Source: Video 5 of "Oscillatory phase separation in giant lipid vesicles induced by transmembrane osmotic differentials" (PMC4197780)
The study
The authors make giant unilamellar vesicles (synthetic lipid compartments, not cells) loaded with sugar or other solutes, dilute the outside medium with water so that the bath is hypotonic, and film the membrane by fluorescence microscopy.

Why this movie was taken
It is a closer look at the membrane surface of vesicles in the hypotonic bath. The vesicles are POPC, sphingomyelin and cholesterol (1:1:1), contain 200 mM sucrose and are diluted in MilliQ water at 23°C. The membrane dye is Rho-DPPE (0.5 mol%, shown in yellow), which prefers the liquid-disordered, POPC-rich phase over the liquid-ordered phase rich in sphingomyelin and cholesterol; where the two coexist, the disordered phase is brighter. Single panel, wide-field view of the lower hemisphere. The caption gives 1 s between frames; the printed clock runs from 00:00 to 02:05, apparently min:s. Scale bar 10 µm. Time since dilution is not stated.

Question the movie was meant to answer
How do the bright and dark regions of the membrane change in number, size, shape and position over time, if at all?

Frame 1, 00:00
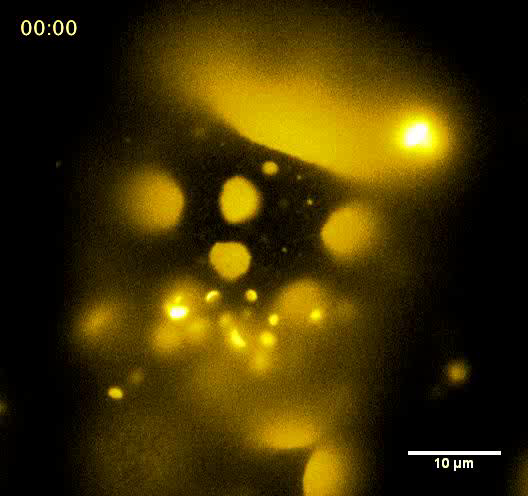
The vesicle is a closed bilayer of POPC, sphingomyelin and cholesterol around trapped sucrose, with no proteins or metabolism, so any response must come from lipid physics and osmosis. Water crosses the bilayer far faster than sucrose, so in dilute medium the vesicle should swell and its membrane tense. In other giant vesicles, such tension is relieved by brief pores that leak solute and reseal, sometimes repeatedly. The experiment asks whether the lateral organization of the lipids responds to this stress.

At the start, the membrane is already phase-separated on the micron scale. Rho-DPPE marks several liquid-disordered domains, the clearest about 4–5 µm across, within a dye-poor, liquid-ordered surround, beside a much larger disordered region. Their sharp edges show two coexisting fluid phases. Line tension, the energy cost of that boundary, favours round outlines; the slightly flattened domain near the centre may be fluctuating or still relaxing. Domains farther up the curved wall blur because they lie out of focus. The small, very bright spots are probably attached vesicles or lipid clumps rather than flat domains. One frame cannot tell whether this pattern is stable, coarsening by fusion, or transient, nor whether the membrane is currently tense.

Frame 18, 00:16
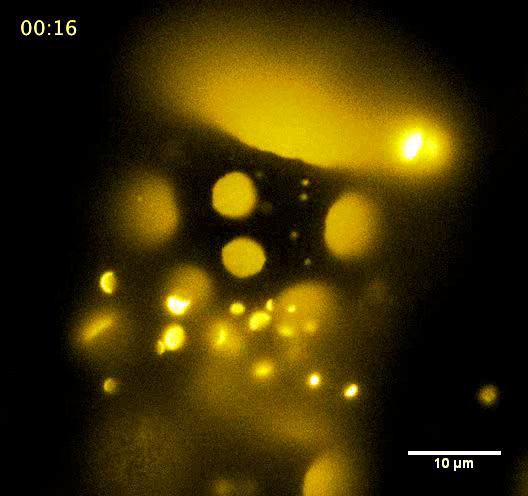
The membrane stays phase-separated throughout these 16 s, and the disordered domains coarsen slightly. A small disordered domain drifts up to the upper of the two central domains, touches it at about 00:07–00:10 and is no longer separate by 00:13. The larger domain ends rounder and bigger by roughly the lost area, so the two probably fused, which shortens the total boundary and lowers line-tension energy. The two central domains stay apart: both move as fluid patches, but the gap between them does not close.

Their outlines flicker between angular and round within seconds, and the edge of the large disordered region ripples too. The flattened domain noted earlier was therefore fluctuating, which suggests a line tension low enough for thermal motion to bend the boundary.

The very bright bodies tumble and move several microns, and some appear as half-moons. They are probably small, separate vesicles, themselves split into two phases, rather than lipid clumps. Neither pore opening nor a change in tension can be read here.

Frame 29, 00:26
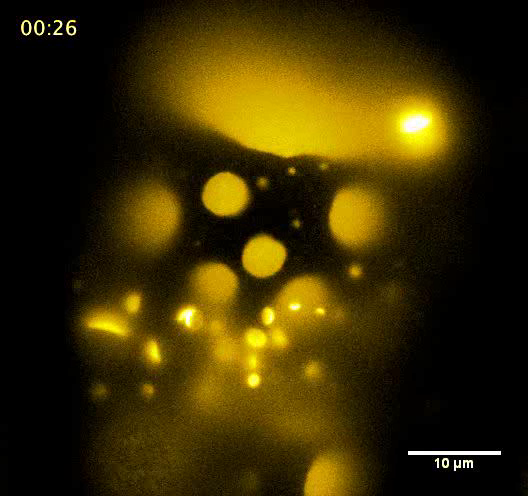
The membrane keeps its two phases through these 10 s, and none of the large disordered domains merge or split, so coarsening slows to the uptake of small pieces. The two central domains hold diameters of roughly 4.5–5 µm but slide in opposite directions, widening the gap between them by about 1 µm. This is independent drift rather than rotation of the whole vesicle. A blurrier neighbour approaches the lower central domain and stops about 1.5 µm short. Fusion probably has to wait for such chance encounters, with drift set by membrane and water viscosity.

The boundaries still flex: the upper domain stretches at 00:18 and is round by 00:26, while the large region's edge develops a shallow kink. A disordered speck lies against the lower central domain at 00:24. At 00:25 it is gone, the domain's outline is angular at that side, and the domain has gained about 0.5 µm², roughly 3%, so it probably fused there rather than leaving focus. So far no osmotic cycle shows in the lipid pattern.

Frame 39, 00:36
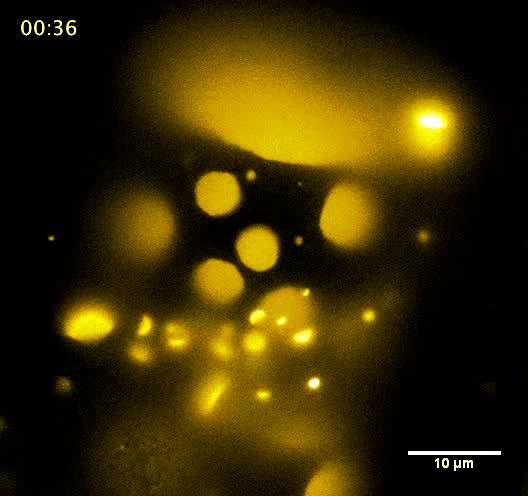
The domains come close without the large ones merging, so near-contact alone does not guarantee quick fusion. The neighbour below the lower central domain sharpens as it moves into focus, and the gap between them shrinks from about 1.5 µm to 0.7–0.9 µm. Around 00:34 their facing edges flatten, yet a dye-poor strip of ordered membrane still separates them at 00:36. Draining that strip, or a repulsion between slightly bulged domains, could delay fusion; neither can be tested here.

Four of the large domains shift the same way by about 0.8 µm, so part of this drift is probably shared, from membrane flow or vesicle rotation, while the gap between the two central domains narrows again.

The smallest disordered specks beside the large region become fewer: two close together at 00:34 and touching at 00:35 leave one clear speck at 00:36. They probably fused, but loss of focus is possible. The large region's kink smooths out, as line tension predicts. Phase separation persists throughout, with no sign yet of the domains dissolving.

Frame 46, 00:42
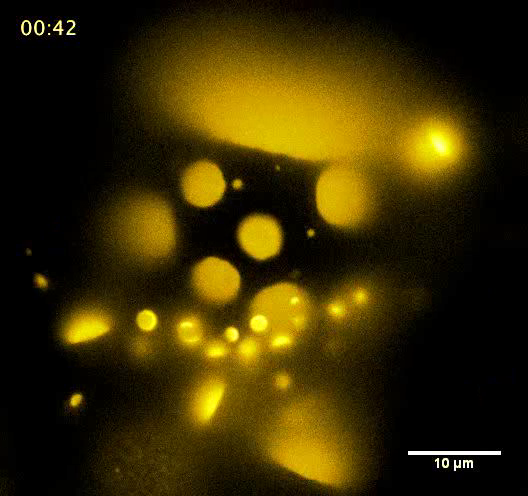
Coarsening resumes well below the in-focus base. A disordered domain there and its blurred neighbour are still separate at 00:40, but by 00:41 they form one elongated patch, and by 00:42 that patch is broader, with its far edge pulled in. This is probably fusion: once the ordered strip between them breaks, line tension draws the joined boundary inward within about a second. Defocus hides the exact contact point. Because one edge of this domain is sharp about 30 µm from the main vesicle's in-focus base, it may belong to an adjoining vesicle rather than to the same membrane.

The close pair at the centre does the opposite. The lower central domain and its neighbour come within about 0.7 µm at 00:37, then part to roughly 2 µm without merging, and the upper central domain also drifts away. A close approach is therefore reversible, as expected if the domains do not attract each other strongly, though repulsion is still unproven.

The large domain to one side moves about 2 µm toward the large disordered region and nearly reaches its edge; blur there prevents calling a merger. The small specks persist, and the two phases stay distinct, with no dissolution.

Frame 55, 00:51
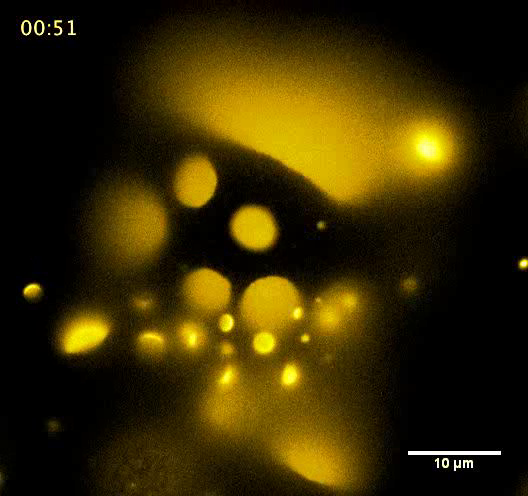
Coarsening takes its largest step so far. The large domain that had reached the edge of the large disordered region lingers there as a distinct lobe through 00:50. By 00:51 the notch between them is gone and one continuous boundary runs into a broad bulge where the domain sat, so the two have almost certainly fused. Hence the near-contact at 00:42 was not yet a merger. Some eight seconds of waiting, then joining within about 1 s, fit a slow step in breaking the thin ordered strip, followed by quick, line-tension-driven rounding against membrane and water viscosity. The remaining bulge suggests this rounding is unfinished.

A small speck touches the upper central domain at 00:45 and is gone by 00:46, as that domain gains about 1 µm², so it was probably absorbed rather than lost from focus. The other large domains keep their sizes, and the lower pair, the lower central domain's former neighbour and the larger domain on its far side, stays about 1 µm apart. Disordered membrane is thus being gathered into fewer domains rather than dissolving, with no osmotic cycle apparent.

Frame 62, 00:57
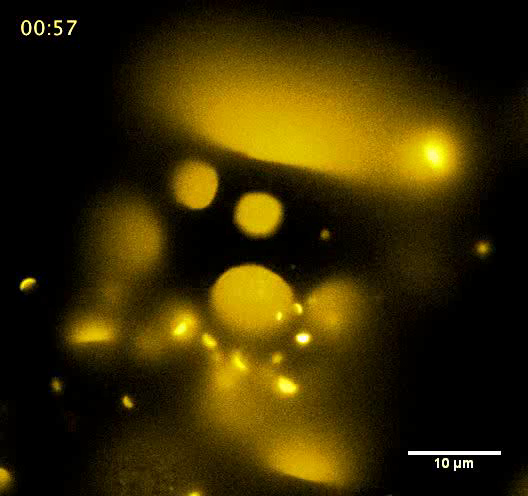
Coarsening continues: two domains at the lower edge of the in-focus base now fuse. One is the neighbour that earlier approached the lower central domain and parted again; its partner is the larger domain on its other side, so the lower central domain itself stays free. Their gap of about 1 µm narrows to a thin ordered strip by 00:56, as the larger domain stretches toward its neighbour. They are still distinguishable in the first frame stamped 00:57, and in the next they form one smooth, slightly oval domain. Joining and most of the rounding therefore take about a second or less, so finding and breaking through to a neighbour, rather than membrane flow afterward, probably limits coarsening here.

Domains about 5 and nearly 7 µm across give one of roughly 9 by 7.5 µm, close to their summed area. Disordered lipid is thus conserved while boundary length falls by about a quarter, the line-tension gain.

The bulge on the large disordered region flattens mostly by 00:52–00:53, supporting the fusion inferred there. The two original central domains, lying between it and the new one, flex but stay separate. The phases show no remixing.

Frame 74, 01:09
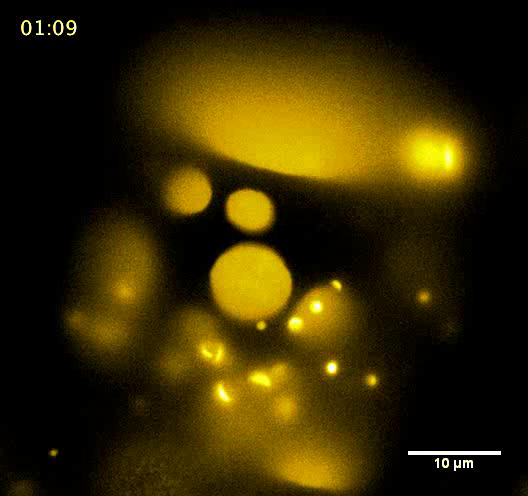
The membrane is between large mergers: the newly fused domain finishes rounding and drifts, while no large in-focus domain joins another. Its oval is already nearly circular, about 10–15% longer than wide, by 00:58. Its later shape changes are no larger than its flexing and the sharpening of its blurred lower edge, so almost all the rounding was immediate. It can still bend, flattening briefly on its upper side at 01:05 before recovering, so thermal motion probably still works against line tension.

Its gap to the original lower central domain falls from about 3 µm to about 1.5 µm, setting up a possible encounter. The two original central domains also approach each other, from nearly 3 µm to about 1.4 µm at 01:03, then part slightly to nearly 2 µm, another reversible approach; both remain about 5 µm across.

Three bright bodies hold their order beside a blurred disordered domain from about 01:03 while others tumble freely, so they may be loosely attached there. The two phases persist beyond a minute, with no osmotic cycling visible.

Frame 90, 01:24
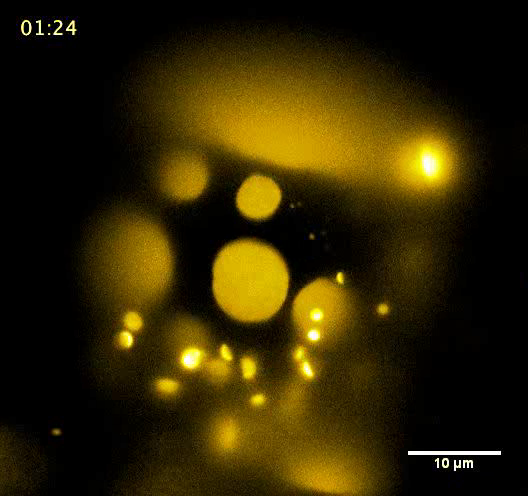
The membrane stays in its slow phase at the in-focus base: the large domains there meet or part without fusing. The expected encounter above the merged domain fails, as its gap to the original lower central domain wavers and ends near 2.5 µm, while the two original central domains separate from nearly 2 to about 3.6 µm. The merged domain still flexes, becoming slightly polygonal, but keeps its size of roughly 8 by 9 µm. The domain on its other flank sharpens into focus and hovers about 0.8 µm away.

On the opposite, blurred flank, two disordered patches appear linked as a lobed shape until about 01:20 and form one broad oval by 01:24, possibly another fusion. Some patches sharpen while others blur, so vesicle rotation or tilt probably contributes to this change and to the drift.

Faint submicron specks appear from about 01:14–01:16 in the dye-poor ordered membrane and remain dispersed to 01:24, a few of them brightening. They could be newly nucleated disordered domains, hinting at a shift in phase balance, or small ones carried into focus; these frames cannot decide. One of the three bright bodies leaves the flanking domain by 01:16, so its attachment was weak at most. No remixing or osmotic cycle is evident.

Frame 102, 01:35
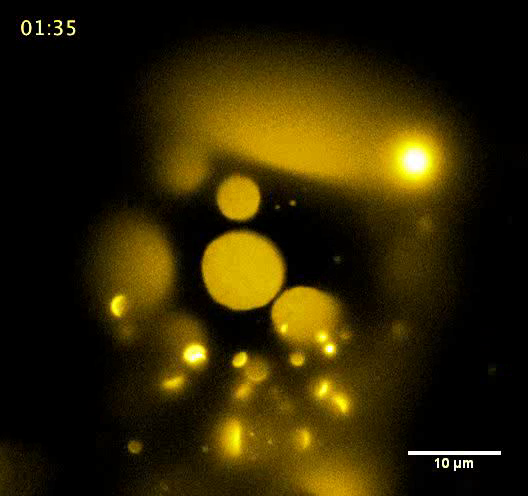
The membrane remains in its slow phase: two domains crowd the merged domain, but neither fuses with it. The flanking disordered domain, now sharper, hovers about 1 µm away until 01:30, then closes at 01:31 to a few tenths of a micron and stays within about 0.5 µm. A thin dye-poor strip of ordered membrane still separates them at 01:35, while the earlier lower pair joined within a second or two of such an approach. Waiting times at close range therefore vary, as expected for a chance rupture of that strip, though repulsion between bulged domains could also prolong them. The original lower central domain, on the merged domain's upper side, closes its gap from about 2.5 to 1.3 µm.

The merged domain flexes between rounded and angular outlines at nearly constant area, so thermal bending persists with little gain or loss of disordered lipid. The faint specks stay few and do not visibly grow, which weakens the idea of ongoing nucleation. Tumbling bright bodies alternately appear as half-moons and rimmed discs, strengthening their reading as small two-phase vesicles. The original upper central domain, now blurred, nears the large disordered region, but defocus prevents calling a merger. There is still no remixing.

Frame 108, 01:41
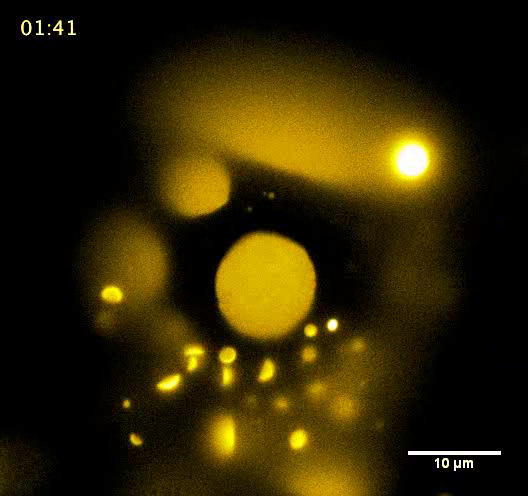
Coarsening leaves its slow phase with two fusions in about 4 s. The flanking disordered domain, within about 0.5 µm of the merged domain since 01:31, is still distinguishable at 01:37, but by 01:38 the two form one smooth oval about 14 µm long. By 01:39–01:40 it is a nearly circular domain about 11 µm across. The ordered strip thus delayed fusion for about 6 s at close range without preventing it, and line tension then did most of the rounding within 1–2 s. The final area roughly equals the two domains' sum, so disordered lipid is conserved while their boundary shortens by over a quarter.

The original lower central domain then closes on its blurred neighbour, the original upper central domain, at 01:40, and a single domain about 7 µm across replaces both at 01:41. This is almost certainly fusion. The two central domains, only a few microns apart from the first frame, thus took more than 100 s to join, and the upper one had not joined the large disordered region earlier. A few faint specks remain. The phases persist, and nothing yet shows osmotic cycling.

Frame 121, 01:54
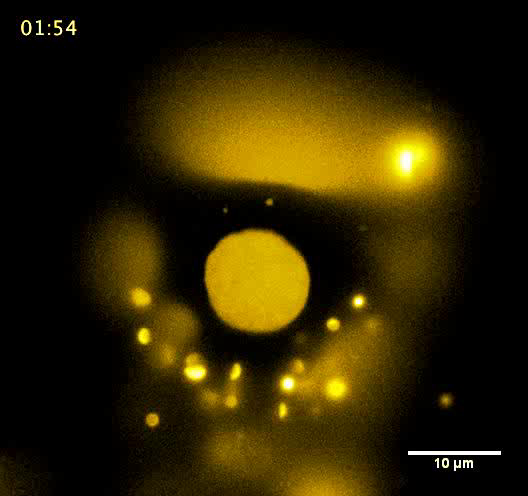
The disordered phase coarsens again: the roughly 7 µm domain formed by fusion at 01:41 has now almost certainly joined the large disordered region. Through 01:53 it sits against that region as a distinct lobe with a clear notch between them. By 01:54 the lobe and notch are gone, and the region's edge runs smoothly across the place where it sat. Joined domains earlier rounded within a second or two, so a notch lasting over ten seconds argues that an ordered strip, hidden by defocus, kept them apart until it broke. Line tension then pulled the lobe in within about 1 s; the slight bend left in the edge may be unfinished relaxation or thermal flexing.

The central domain stays about 11 µm across and flexes only slightly, fusing with nothing large. The few faint specks above it persist without visible growth, giving no support to ongoing nucleation. Disordered lipid keeps gathering into fewer, larger domains, with no remixing and so no visible osmotic cycling.

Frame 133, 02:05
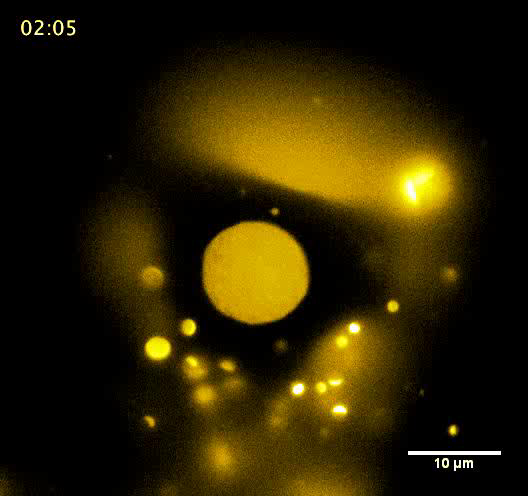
The membrane ends the movie still coarsening, now mainly on its blurred flanks. The roughly 5 µm disordered domain low on one side is separate from its larger neighbour until about 01:57. By 01:59–02:01 it is no longer distinct, and the neighbour extends down into its place. The two probably fused, though defocus leaves drift out of view possible. The central domain stays about 11 µm across and flexes only slightly, with no large in-focus partner in reach. A submicron speck comes within about 1 µm of it without being absorbed. The large region's edge straightens, consistent with line tension finishing the smoothing after its last fusion, while its growing slope may reflect vesicle rotation.

Over two minutes, disordered domains became fewer, larger and rounder through drift and fusion, without remixing. This shows sustained coarsening. It does not exclude osmotic cycling: the recording may simply fall within one phase-separated stage of a longer cycle, and membrane tension was never measured.

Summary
The vesicle is a protein-free bilayer around trapped sucrose. Its POPC, sphingomyelin and cholesterol separate into two fluid phases: disordered domains, marked by Rho-DPPE, in an ordered surround. Domains drift by membrane flow, thermal motion and probably some vesicle rotation. When two meet, a thin ordered strip must break before they join; line tension then rounds the product.

From 00:00 the membrane held several 4–6 µm domains beside a much larger disordered region. A flank domain joined that region by 00:51, and two domains at the lower edge of the base fused at 00:57 into a 9 by 7.5 µm oval that rounded within about a second. After a slow phase, this domain fused with its neighbour at 01:37–01:38 and was about 11 µm across by 01:40. The two original central domains joined each other only at 01:41, and their product almost certainly entered the large region by 01:54. Fused areas roughly matched their parents' sums. The phases never remixed. In other giant vesicles, hypotonic swelling tenses the membrane, promotes phase separation and ends in brief resealing pores (PMC10859933); here neither tension nor pores could be seen.

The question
The disordered domains became fewer, larger and rounder by drifting, colliding and fusing. Near the centre, several domains of 4–6 µm at 00:00 and 00:36 gave way to a larger one at 00:57 and a single domain of about 11 µm at 02:05. Boundaries flexed, and positions shifted by microns, with some approaches reversing.

The movie answers clearly for in-focus membrane: 00:56–00:57 and 01:37–01:41 show fusion and rounding directly. It answers only partly for the whole vesicle, because blurred flank mergers and true domain counts are uncertain, and the merger at 00:41 may lie on an adjoining vesicle. It does not show large domains dissolving or reappearing. In the same study's Video 2 (vesicles about 13 µm across, 1 M sucrose), one vesicle stayed phase-separated for about 20 s, and later over a minute, before each return to a uniform membrane. Two phases persist here for the full 125 s, which cannot exclude a slower cycle in this larger, more weakly loaded vesicle.

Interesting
1. Close approach does not predict fusion time. One pair joined within a second or two of closing its gap at 00:56; another hovered about 1 µm apart, then stayed within 0.5 µm for about 6 s before 01:38; a third came within about 0.7 µm at 00:37 and parted. Chance rupture of the ordered strip, or repulsion between bulged domains, could explain this. I am confident of the variation, not the cause. Imaging domains in profile while setting tension by micropipette would test bulging.

2. Domain edges flex yet recover, sometimes looking angular. This probably reflects thermal motion against low line tension, though flow or neighbours could contribute. Moderate confidence. Fast imaging of isolated domains would give the fluctuation spectrum and line tension; changing cholesterol should alter both.

3. Bright bodies often appear as half-moons, suggesting small vesicles already separated into two large patches while the big vesicle still coarsens. Smaller membranes may finish sooner because domains travel shorter distances. Different lipid composition could also matter: in vesicles of the same three lipids, daughter vesicles became two-faced while the mother stayed uniform, which those authors attribute to composition (PMC10859933). Fairly confident they are two-phase, speculative on timing. Confocal imaging with an ordered-phase dye, following vesicles of different sizes from dilution, would test this.

